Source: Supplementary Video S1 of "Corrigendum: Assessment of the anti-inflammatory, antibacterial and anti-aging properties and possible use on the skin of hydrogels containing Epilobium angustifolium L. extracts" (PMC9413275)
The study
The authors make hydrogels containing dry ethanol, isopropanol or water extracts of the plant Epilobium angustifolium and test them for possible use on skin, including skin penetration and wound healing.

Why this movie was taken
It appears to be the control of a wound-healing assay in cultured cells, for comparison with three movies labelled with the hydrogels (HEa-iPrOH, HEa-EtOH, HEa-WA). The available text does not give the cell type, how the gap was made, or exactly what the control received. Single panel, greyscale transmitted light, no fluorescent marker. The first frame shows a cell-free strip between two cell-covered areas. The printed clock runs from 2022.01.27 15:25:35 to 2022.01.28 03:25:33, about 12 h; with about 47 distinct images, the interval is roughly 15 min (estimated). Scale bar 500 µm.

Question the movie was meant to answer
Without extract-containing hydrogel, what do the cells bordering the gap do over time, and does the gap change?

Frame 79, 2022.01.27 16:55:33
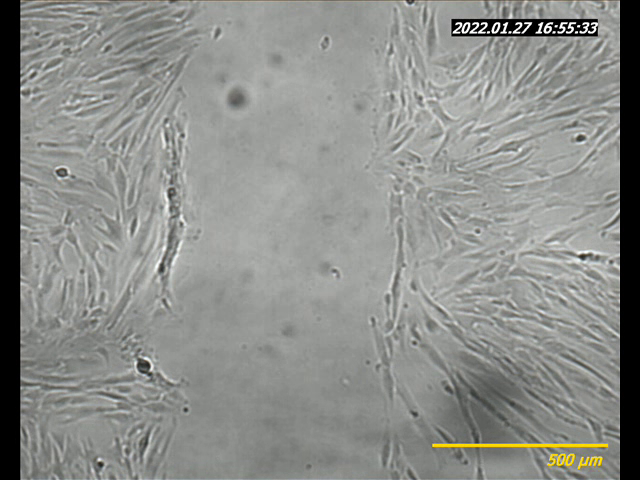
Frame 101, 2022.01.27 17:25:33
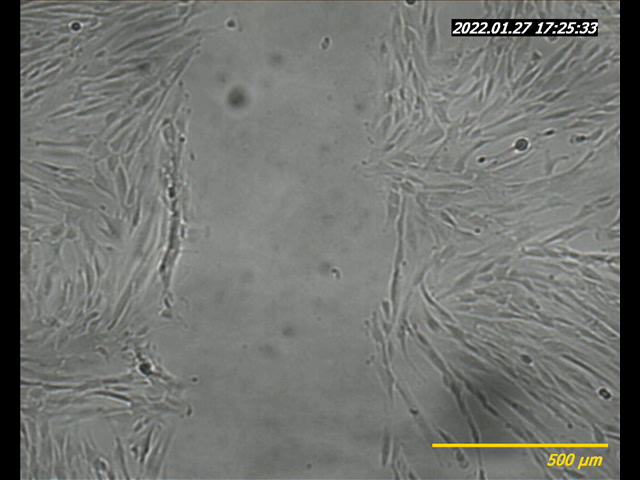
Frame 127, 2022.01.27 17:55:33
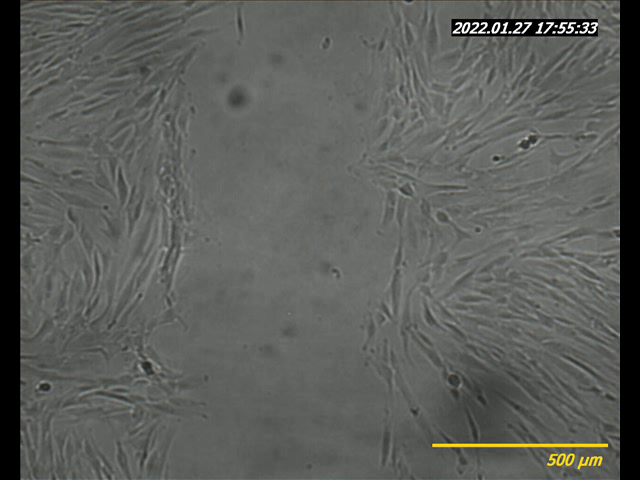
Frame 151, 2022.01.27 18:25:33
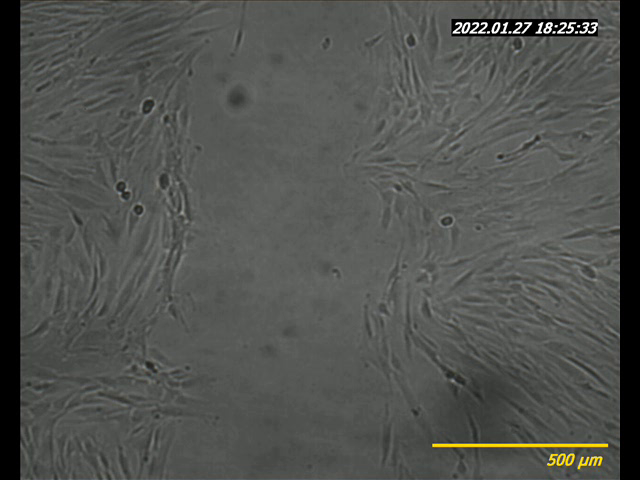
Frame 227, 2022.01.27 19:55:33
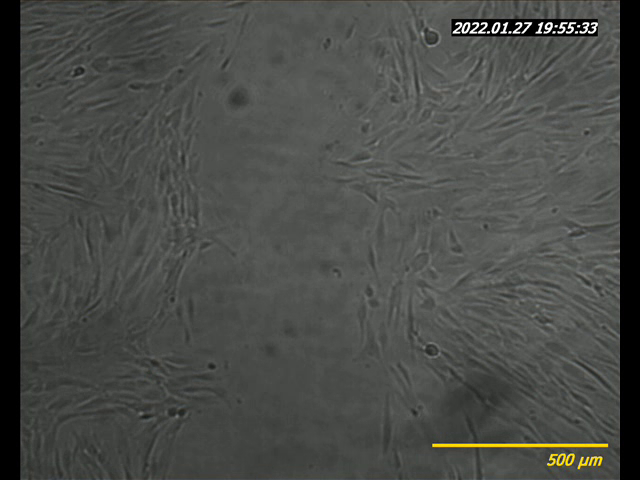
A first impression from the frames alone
Small bodies riding on the layer suggest cells move toward the gap far behind the front, with speed falling with depth. Two compact dark bodies, probably debris or cell remnants, can be followed through most of the close-ups. From about 19:55 to 03:25 the one nearer the gap shifts steadily toward it by roughly 110 µm. The deeper one shifts only about 35 to 45 µm and is nearly still after 23:55. The round blurred spot in the gap stays in place, so stage drift is an unlikely cause. If the bodies are stuck to cells, the tissue behind the front is being drawn forward and stretched along the advance, and front cells are not simply leaving a stationary layer. The notes described only the front and did not mention this. The distances are rough readings from the close-ups, identity is assumed across 30 min steps, and a body could instead be carried by a single cell.

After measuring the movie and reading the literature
Drifting specks do not show tissue being pulled
Two dark specks on a sheet of skin fibroblasts really do move toward the wound, but most cell texture at the same depths does not, so the specks more likely follow single cells or loose debris than a sheet being drawn forward from deep behind the edge.

The movie is the control of a scratch assay in primary human dermal fibroblasts, imaged every 30 min for 12 h. The first reader followed two dark bodies on the layer right of the gap and proposed that tissue far behind the front is drawn forward and stretched.

Whether the bodies are fixed to particular cells could not be tested: nothing is labelled. What can be tested is whether they move, and whether their surroundings move with them.

They move. From 19:55 to 03:25 body A, about 243 µm behind the margin, went 119 µm toward the gap; body B, about 530 µm behind, went 38 µm and stopped. Stage drift was small and opposite. Motion was not steady: both first moved about 25 µm away.

Their surroundings mostly do not keep up. Around A, texture 25-70 px away summed to only 2-3 µm, although small-window tracking centred on A follows it to about a pixel per step. At 113-255 µm on this side, 8 of 409 texture tracks matched A's 16 µm/h, and the mean was 0.9 µm/h [0.0, 2.0]. Deeper, 935 tracks averaged -0.1 and 0.4 µm/h in two bins, both intervals including zero. That longer tracker lost A in 3 of 5 starts, so it may miss some fast movers.

Several measurements go the other way. Around B the texture moved 12-21 µm of B's 38. Among deep tracks 20 were fast toward the gap and 10 away. Early in the movie the deep right layer also crept gapward, only partly explained by drift. In the treated movies some deep sides creep toward the gap and others away, with drift uncorrected. A slow draw of up to about 3 µm/h is therefore not excluded.

A gradient does exist. Flow within 113 µm of the margin exceeded that at 255-397 µm on 7 of 8 sides, with separate intervals on 4; the control's right side is among the overlapping ones. Forty deep bodies in the other movies show no net direction, three clearly toward and four away.

The best reading is debris carried by individual fibroblasts; A's place at the end of a thin process for part of the time fits, but carriage is inferred. Advance behind the front is supported only nearer than about 250 µm.

In the passages read, the parent paper reports closure only; its Figure 5 image was not available. Velocity falling with distance from the front, and leaders pulling followers, are established for cohesive monolayers (PMC5990758). This is an ordinary finding.

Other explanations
R1. Deep sheet drawn forward and stretched. For: A/B speed difference; 12-21 µm near B; 20 versus 10 fast deep tracks. Against: intervals include zero at both deep bins, A's surroundings nearly still, reversals. The upper limit of 2.9 µm/h at 397-560 µm allows about 22 µm in 7.5 h, so a slow draw is not excluded. About 0.18. Graded flow nearer than 255 µm is supported.
R2. Debris rolling or moved by medium. For: reversals. Against: B is still while A moves. About 0.08.
R3. Stage drift. Measured drift is small and opposite. Below 0.02.
R4. Identity switches. Steps about 7 px or less, one compact body each time. About 0.03.

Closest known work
PMC5990758 (passages opened), the nearest: monolayer migration; it cites that velocity decreases with distance to the front, sees velocity near zero and occasionally negative far from it, and models advancing cells pulling followers. Same: falling profile. Different: cohesive sheets in strips, proliferation inhibited, velocity set by density. Left as new here: only the rough 250 µm reach in one dermal-fibroblast control scratch.
PMC7996888 (passages opened): wound-edge points in glioblastoma scratch assays; not motion behind the front.
PMC4902125 (abstract only): mesenchymal collective migration review.
PMC4208362 (abstract only): leading-edge analysis.
My searches found no paper using debris as a tissue-flow marker.

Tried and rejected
First blob tracker failed its control, missing A and B; not used. The retuned one recovers A (+97 µm, images 3-24) and B (+28 µm); in the control movie itself it gives only 12 bodies outside the gap, 2 of them deeper than 260 µm (mean +2.4 µm/h), too few to test the claim there. The synthetic 4 px shift is a weak control, since it also moves any static pattern. Larger windows underestimate mixed motion, so static-background subtraction with small windows was added. The 2.5 h tracking gave results only without background subtraction; the second half of that run did not print. A body behind A late on was dropped for ambiguous identity. cv2 unavailable.

